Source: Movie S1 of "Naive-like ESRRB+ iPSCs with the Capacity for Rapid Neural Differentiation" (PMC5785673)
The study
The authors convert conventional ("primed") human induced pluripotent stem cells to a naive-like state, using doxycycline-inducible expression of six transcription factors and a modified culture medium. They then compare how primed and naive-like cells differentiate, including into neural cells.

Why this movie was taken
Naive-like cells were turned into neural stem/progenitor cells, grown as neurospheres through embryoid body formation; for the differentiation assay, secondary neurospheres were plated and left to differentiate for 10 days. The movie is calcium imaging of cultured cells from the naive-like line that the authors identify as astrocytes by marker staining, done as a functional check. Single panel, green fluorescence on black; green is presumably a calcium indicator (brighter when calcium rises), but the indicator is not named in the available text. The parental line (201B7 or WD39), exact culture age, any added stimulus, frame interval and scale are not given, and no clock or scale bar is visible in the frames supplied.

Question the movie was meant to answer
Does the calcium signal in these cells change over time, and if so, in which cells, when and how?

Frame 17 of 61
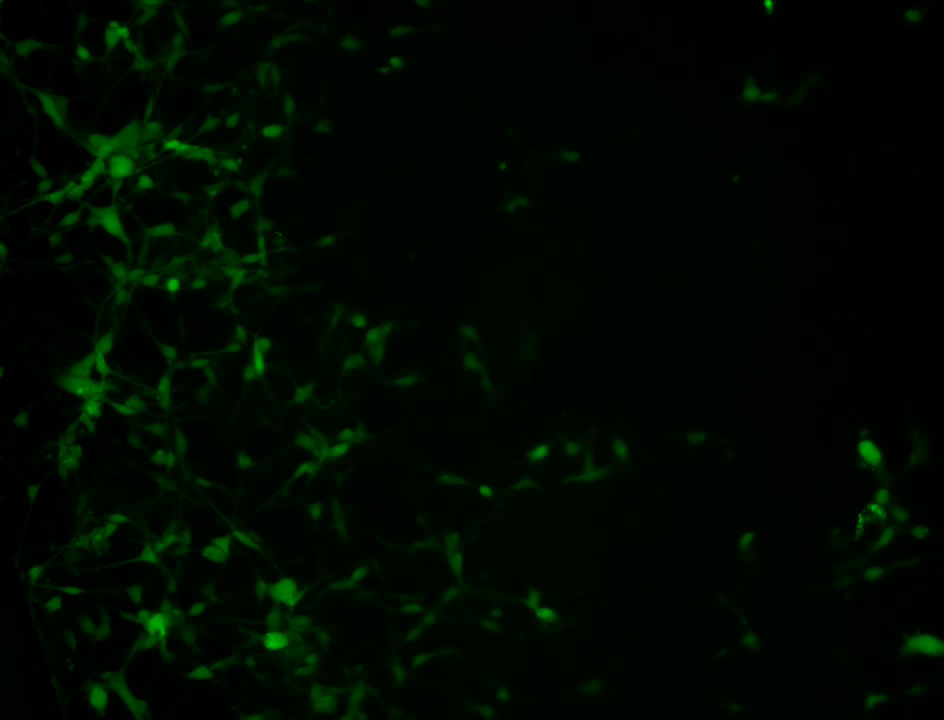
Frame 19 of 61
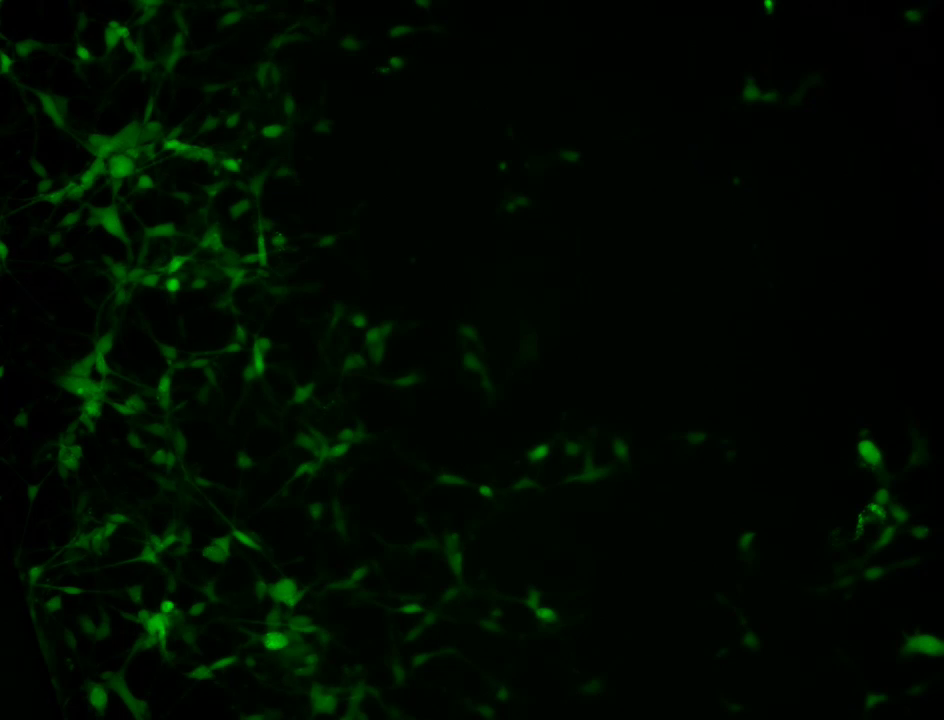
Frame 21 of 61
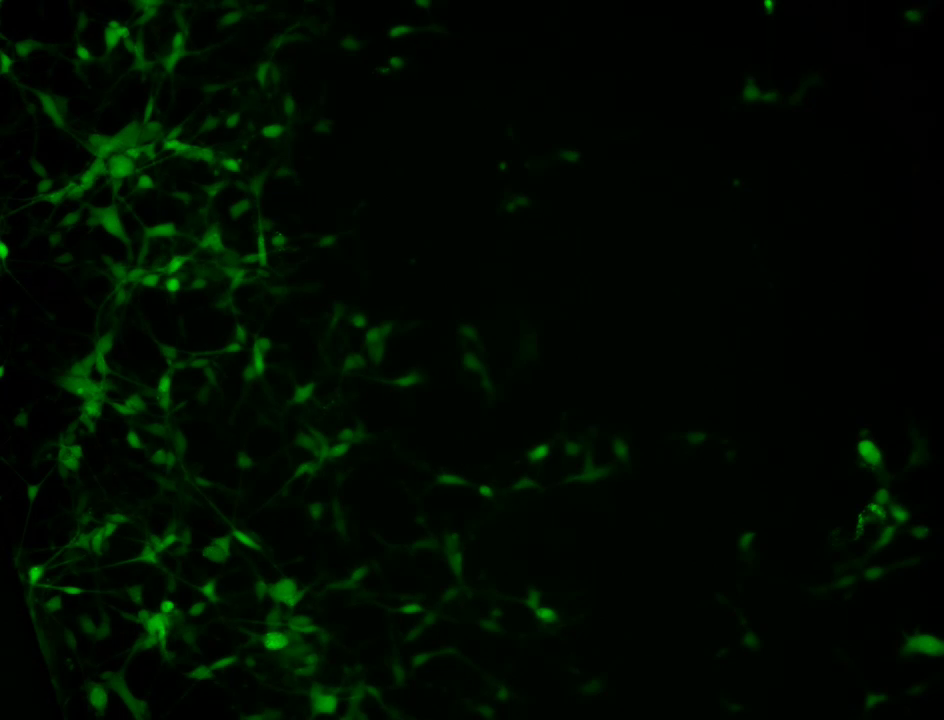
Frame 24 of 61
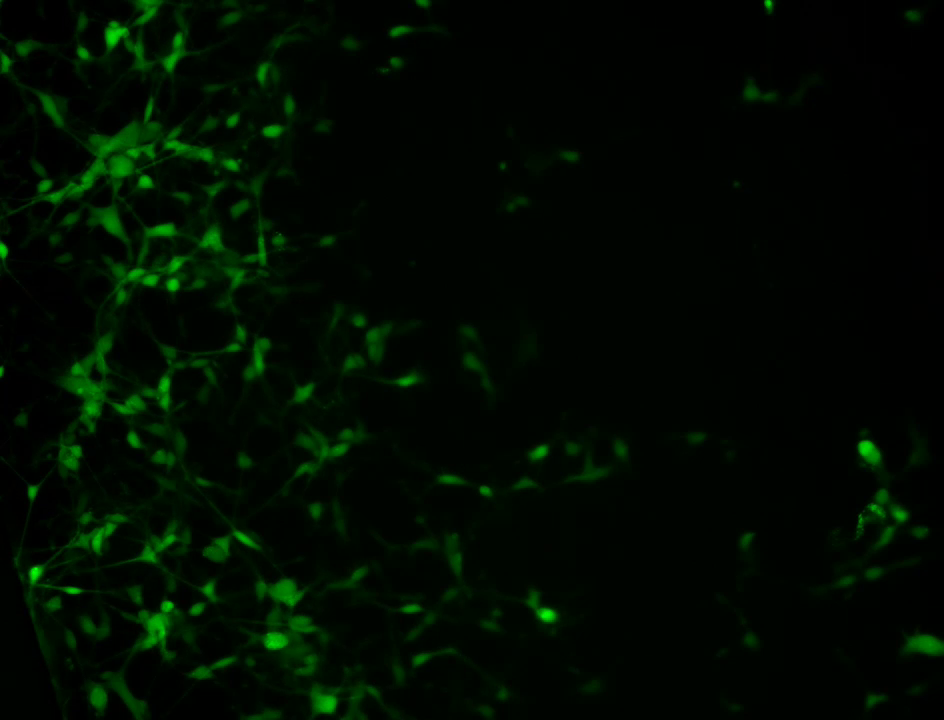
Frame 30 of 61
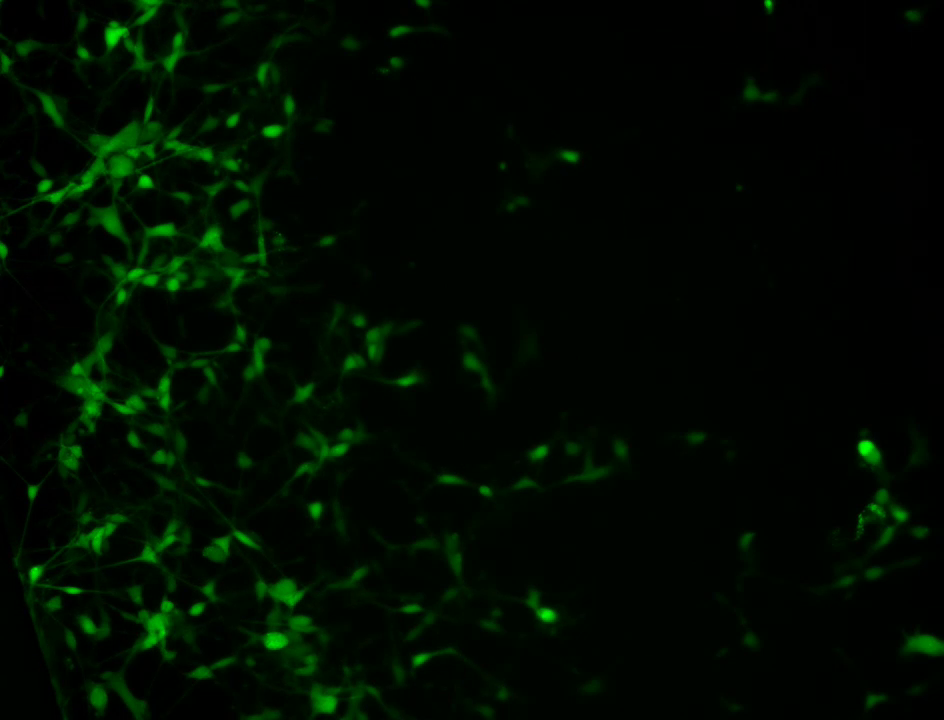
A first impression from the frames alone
Early cells rise and recover fast; late cells rise slowly and hold their calcium. Earlier notes measured that cells firing first rise within about a frame and recover furthest, even at equal times after onset. Late cells climb over many frames and stay near a plateau. The compact cell in the row ends near 1.3 times rest, while the late compact cell still holds about 2.0. A single mechanism with different delays would give similar shapes shifted in time. Two response modes are therefore possible: brief release from ER stores in strongly driven cells and lasting entry in weakly driven ones, or two cell types in one culture. Sustained ATP responses that depend on calcium entry are known in human astrocytes, but this link between latency and shape within one dish is not explained by the background.

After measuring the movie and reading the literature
Late-responding cells rise slowly after ATP
After ATP was added, cells that lit up first tended to rise faster than cells that lit up later, a loose trend already visible in four cells plotted by the authors, and this movie cannot tell whether one kind of response or two lies behind it.

No test here can identify the mechanism: there is no drug, no stain, no raw data and no second movie. What can be tested is the shape of the responses.

This is an ATP trial. Replated, Ara-C-treated cells loaded with Fluo-4 received 1 mM ATP. Matching the movie to Fig S6C puts ATP near frame 11 at about one second per frame.

Cells that start earlier tend to rise faster. Of 166 responding segments, 37 of 56 in the earliest third are faster than the median and 37 of 56 in the latest third are slower; rho is 0.43 to 0.55 by onset definition. It is a tendency, broken by about a third. Drift, bulk clipping and resting brightness do not explain it.

The claim about recovery is weaker. At a fixed time after half-rise, 33 of 55 early segments have lost more than the median and 28 of 43 late ones less. Counted from each peak, the figures are 27 of 48 and 22 of 38, near chance. Forty-two segments peak after frame 41, so most of their recovery is unfilmed. The row cell behaves as described. Of two possible late partners, one falls faster at first; the other holds, but is clipped and overlaps another body.

One mode or two cannot be settled. Delay alone is inadequate: a shared curve fits 77 of 106 strong, early-peaking responders when shifted, and 101 when also stretched, with an extra parameter. Most amplitude cuts favour one group, but all 166 together favour two, and the second comprises 25 weak, early-starting, slow segments, not late ones. The grouping test found simulated groups in only 13 of 30 runs even at the widest separation. I therefore withdraw my earlier statement of a continuum. I still prefer one response with variable build-up speed, at about 60%, as inference. Store release versus entry, suggested by the store-operated slow phase in human astrocytes, and mixed cell types remain open. No spatial gradient appears.

The authors already plot the pattern for four cells of this field in Fig S6C, without comment in the passages read. The nearest study, in rat astrocytes, measured latency and rise time in very many cells and found wide heterogeneity. What is left is a loose correlation in 166 segments of one compressed movie. Interest is low.

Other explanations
1. Store release in early cells, lasting entry in late cells (about 15%). For: in human astrocytes the slow ATP decay phase needs external calcium and store-operated entry, and BzATP gives a slow sustained plateau (PMC3903030); the latest fifth holds 0.85 of its peak 30 frames after half-rise. Against: onset hardly predicts decay from peak (27 of 48 and 22 of 38); one late candidate falls faster at first. Not excluded.

2. Two cell types (about 15%). For: only 18.5-20.5% of cells were GFAP-positive in the separate assay cultures; this culture was then replated with Ara-C, so its make-up is unknown. Against: no stable grouping (low power). Not excluded.

3. Uneven ATP arrival or cell-to-cell spread (under 5% as main cause). No onset gradient (rho 0.09, 0.10), neighbour similarity 0.05 (p 0.16), no density link.

4. Measurement effects as the main cause (about 5-10%). Film end hides decay in late-peaking cells; overlap and clipping affect (864,446); halo signal is present and could make weak slow traces. Against as sole cause: the onset-rise link persists at peak dF/F0 above 1.2 (rho 0.55, n=64). Fluo-4 saturation and display gamma cannot be tested.

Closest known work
Nearest: PMC3201978 (opened in passages). Rat astrocyte cultures, fluo-4, up to 1 mM ATP, more than 750,000 cells over all agonists; latency, rise, peak and area per cell; broad heterogeneity unrelated to F0; long-term classes from single spike to sustained. Same measures; the passages read show no latency-rise or latency-decay test, but I did not read it all. What may be left as new is only the loose onset-rise correlation (166 segments, one movie), in human naive-like iPSC-derived cells.
PMC5660282 (opened in passages): mouse slices, ATP pulses; response types; model continuum from IP3 rise duration and fluxes. Latency removed in part of the analysis.
PMC5199124 (opened in passages): MCF10A, ATP; variable latency and decay, no clear time-course archetypes, yet three states from model parameters, so failing to see groups in curves does not exclude states.
PMC3903030 (opened in passages): adult human astrocytes, 1 mM ATP, fast and store-operated slow decay, traces averaged over cells.
PMC6985097 (opened in passages): mouse ES-derived astrocytes; latency, rise, decay, monophasic and biphasic.
PMC9868579 (opened in passages): microglia model, less close.
PMC10244972 (abstract only).

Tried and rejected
Delay alone: inadequate (77 of 106 within rms 0.1, against 101 with stretch). Onset as predictor of decay from peak: not found. Two stable groups: not found, but the test is low in power and its answer changes with the amplitude cut. ATP gradient or neighbour spread: not found. Resting brightness: unrelated to onset or rise. Constant background gave slightly more F0-retention link (0.20, p 0.02). Guessed late-cell coordinates in checks fell on empty background and were discarded. My first version said that cells mostly form one continuous spread; a check showed that this was too strong and it is withdrawn.

